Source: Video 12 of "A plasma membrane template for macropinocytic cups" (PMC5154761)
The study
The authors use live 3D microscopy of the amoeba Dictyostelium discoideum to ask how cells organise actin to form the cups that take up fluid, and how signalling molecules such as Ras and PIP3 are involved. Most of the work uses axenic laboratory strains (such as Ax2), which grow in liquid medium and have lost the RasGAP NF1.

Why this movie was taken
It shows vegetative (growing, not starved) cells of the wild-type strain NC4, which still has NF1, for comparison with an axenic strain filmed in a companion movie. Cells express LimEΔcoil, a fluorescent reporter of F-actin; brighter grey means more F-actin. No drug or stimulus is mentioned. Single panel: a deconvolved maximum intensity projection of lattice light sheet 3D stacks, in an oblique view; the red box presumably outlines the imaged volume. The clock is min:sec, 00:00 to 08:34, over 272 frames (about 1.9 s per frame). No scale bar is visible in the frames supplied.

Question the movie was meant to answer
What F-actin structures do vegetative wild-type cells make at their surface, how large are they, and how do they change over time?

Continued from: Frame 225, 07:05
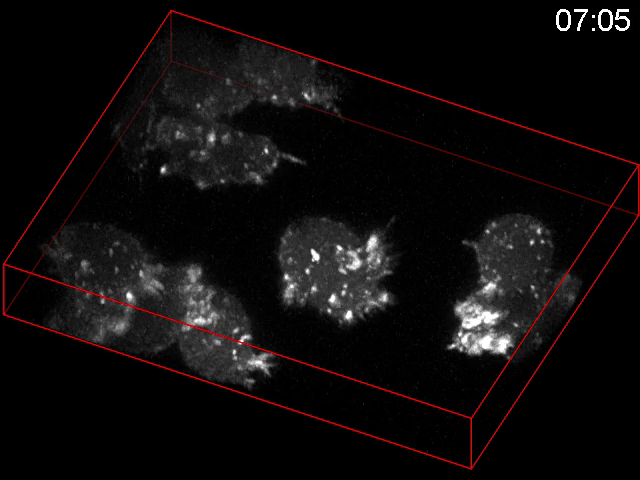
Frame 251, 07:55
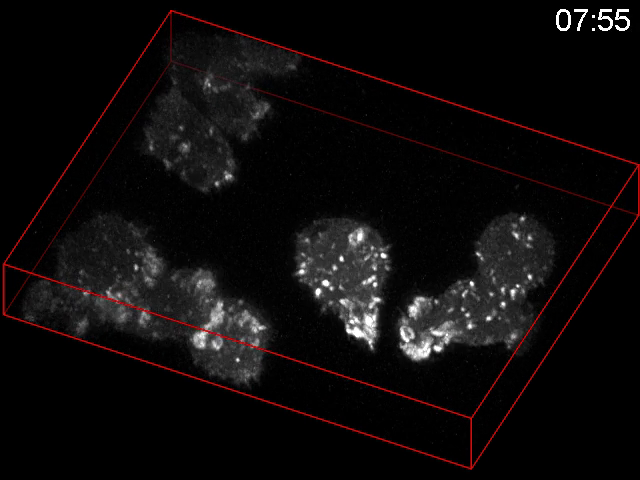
The newcomer beside the crawler turns its dense actin mass into a moving front. The mass breaks into several compact clumps by 07:22, then a body carrying only puncta fills in behind them by 07:37 as the cell elongates. Arp2/3 assembly probably persists at the leading edge while the older network behind it depolymerises. The crawler keeps its own round outline and only puncta, which settles that the folded front of 07:05 belonged mainly to the newcomer. An intense focus near their contact lasts until about 07:39 and is gone by 07:43. By 07:55 the newcomer's front carries a small, sharp ring, a good cup candidate, still open.

The lower cell ends its multipolar phase: its upper-flank ruffle shrinks, and a focus at 07:22 grows into a tapered, actin-rich protrusion facing the newcomer, though not yet touching it. Another small ring appears at its opposite end by 07:52 and is already filling with F-actin at 07:55.

In the group below, the spiky protrusion recedes while contact-side F-actin resolves into small rings, possibly cups, none visibly sealed.

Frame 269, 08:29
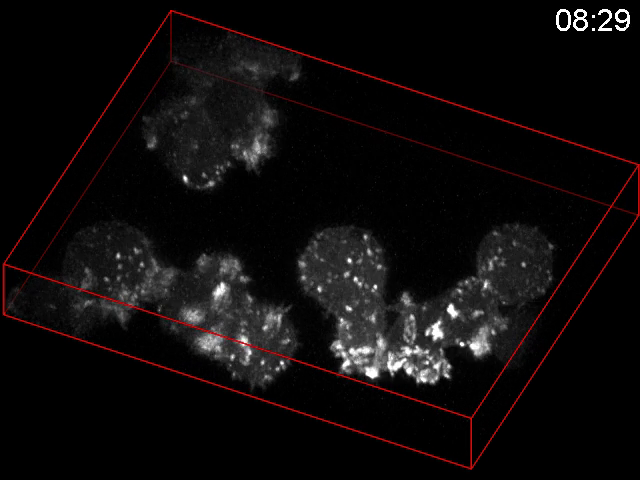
The lower cell and the newcomer meet front to front, then turn their actin assembly sideways. They touch by about 08:04, F-actin first fills the shared region, and by 08:17 each cell has its own ruffled front side by side, with the interface itself less intense. This again suggests that contact redirects Arp2/3 assembly rather than holding it there. The lower cell's tip broadens while its rounded rear keeps only puncta.

The two small rings have different fates. The lower cell's fills in and disperses by 07:58 without visible closure. The newcomer's lasts: it lengthens into an oval by 07:56, narrows to two close walls by 08:00 and to faint lines by 08:09. A bright slit then opens at the same place at 08:11 and becomes a smooth, elongated ring, closed all round by about 08:21 and more broken at 08:29. Its fixed position suggests one compartment whose actin coat thinned and returned: a narrow cup, a coated vacuole or macropinosome, or, as a guess, a phagosome around unlabelled prey. Sealing is not resolved.

In the group below, rings merge into a mesh, and a curved, cup-like rim on one lobe by 08:17 fragments by 08:29. The newcomer also regains clumps behind its front, so its polarity is loosening.

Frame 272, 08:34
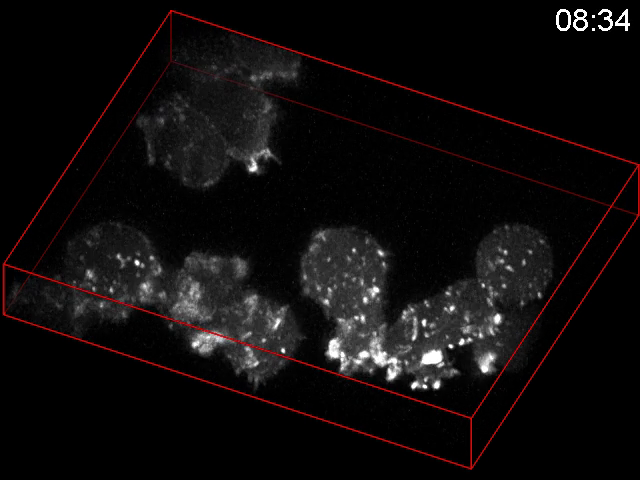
The cells end the movie still remodelling their F-actin within seconds. The newcomer dismantles the clumps behind its front by 08:33, so the loosening of polarity I described at 08:29 was brief. Its front meanwhile thins from a dense mesh to separate foci, including a short bar that compacts into an intense patch by 08:34. A contracting ruffle or small cup would both fit. The lower cell's front loses F-actin at 08:31, then regrows as knobs on its free flank and beside the contact, so contact does not exclude assembly.

The newcomer's elongated ring is still present, about 40 s after a ring first appeared at that site, counting the faint interval near 08:09. Its rim is now uneven, with one wall brighter. Its nature and any sealing remain unresolved. In the far pair, one ruffle shrinks to a spiky knob.

Overall, these NC4 cells make mainly ruffled fronts, puncta and small, transient rings, with only occasional structures as wide as half a cell. That is consistent with NF1 limiting cup size, as measured in other work (PMC4374526), but no uptake is demonstrated here and Ras was not measured.

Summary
Growing Dictyostelium cells continually assemble and dismantle F-actin at their surface. In other work, SCAR/WAVE and Arp2/3 drive this assembly around patches of PIP3 and active Ras, which organise macropinocytic cups (PMC7614961); here only F-actin was reported. At 00:00 the cells already carried meshed fronts, spikes, puncta and small curved ridges or rings. Fronts widened, split and moved around the cell within seconds to tens of seconds, as cells crawled, touched and parted. Two rings seen by 00:26 were gone by 00:38. A cell separating by about 01:42 kept its front opposite its thinning rear, and that front carried a tiny ring until about 01:54. The lower cell repeatedly changed polarity: it turned by 03:13, advanced behind an actin crescent from 04:03 to 04:16, had a single front again by 06:31, and was multipolar by 07:05. Contacts brightened in pulses, and by 08:17 two cells that had met front to front built fronts side by side. At 08:34 remodelling continued; one ring site had lasted about 40 s.

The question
Largely answered for kinds and dynamics, only relatively for size. The cells clearly make ruffled, meshed fronts, spikes and puncta (00:00, 02:09, 03:13, 08:34), plus small rings; one of the sharpest (01:42) measured less than a tenth of its cell's diameter. Most ring-like forms change or disappear within seconds to tens of seconds. A few condense to a patch before vanishing (02:52–03:04), as a closing cup would. Broader forms also occur, such as the rounded mesh of about half a cell's width at 02:51 and the horseshoe at 05:26; both dispersed without visible closure and could be cups, ventral waves or overlapping ruffles. In the companion axenic movie, circular ruffles about half a cell wide dominate instead. Without a scale bar, sizes are only relative. The projection cannot reliably separate cups from ventral waves or vesicles, and no fluid uptake is shown. Smaller rings fit NF1 limiting cup size: in other work, under 10% of wild-type Ras-marked ruffles exceed 2 µm at closure, against half in NF1 mutants (PMC4374526). This movie alone cannot test that cause.

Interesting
First, F-actin at cell contacts comes and goes while cells still touch (00:58–01:40, 02:39–02:54), and colliding fronts turn sideways (08:06–08:17). Contact may trigger, then redirect, Arp2/3 assembly. I am moderately sure of the pulses but unsure of the cause; overlapping cortices also brighten. Imaging two strains with different reporters, plus SCAR/WAVE, would assign each front to its cell.

Second, two cells moved F-actin outward in different ways. In the fan-shaped cell, a mesh travelled to the margin and left an actin-poor interior (00:09–00:22), much as a wave would. In the lower cell, the crescent advanced together with the margin (04:03–04:16), which ordinary protrusion explains. Confidence is moderate for the first sweep and low for any role of waves in resetting polarity. TIRF imaging with Ras and PIP3 reporters would show whether the sweep is ventral and whether it precedes turning.

Third, a ring in the newcomer's front at 07:55 narrowed to faint lines by 08:09, then reopened at the same place from 08:11 as a smooth, elongated ring lasting to the end. It may be one compartment whose actin coat thinned and returned: a narrow cup, a coated vacuole or a phagosome. Confidence is moderate that it is one site, low for its identity. Fluorescent dextran, labelled bacteria and optical sections would distinguish these.

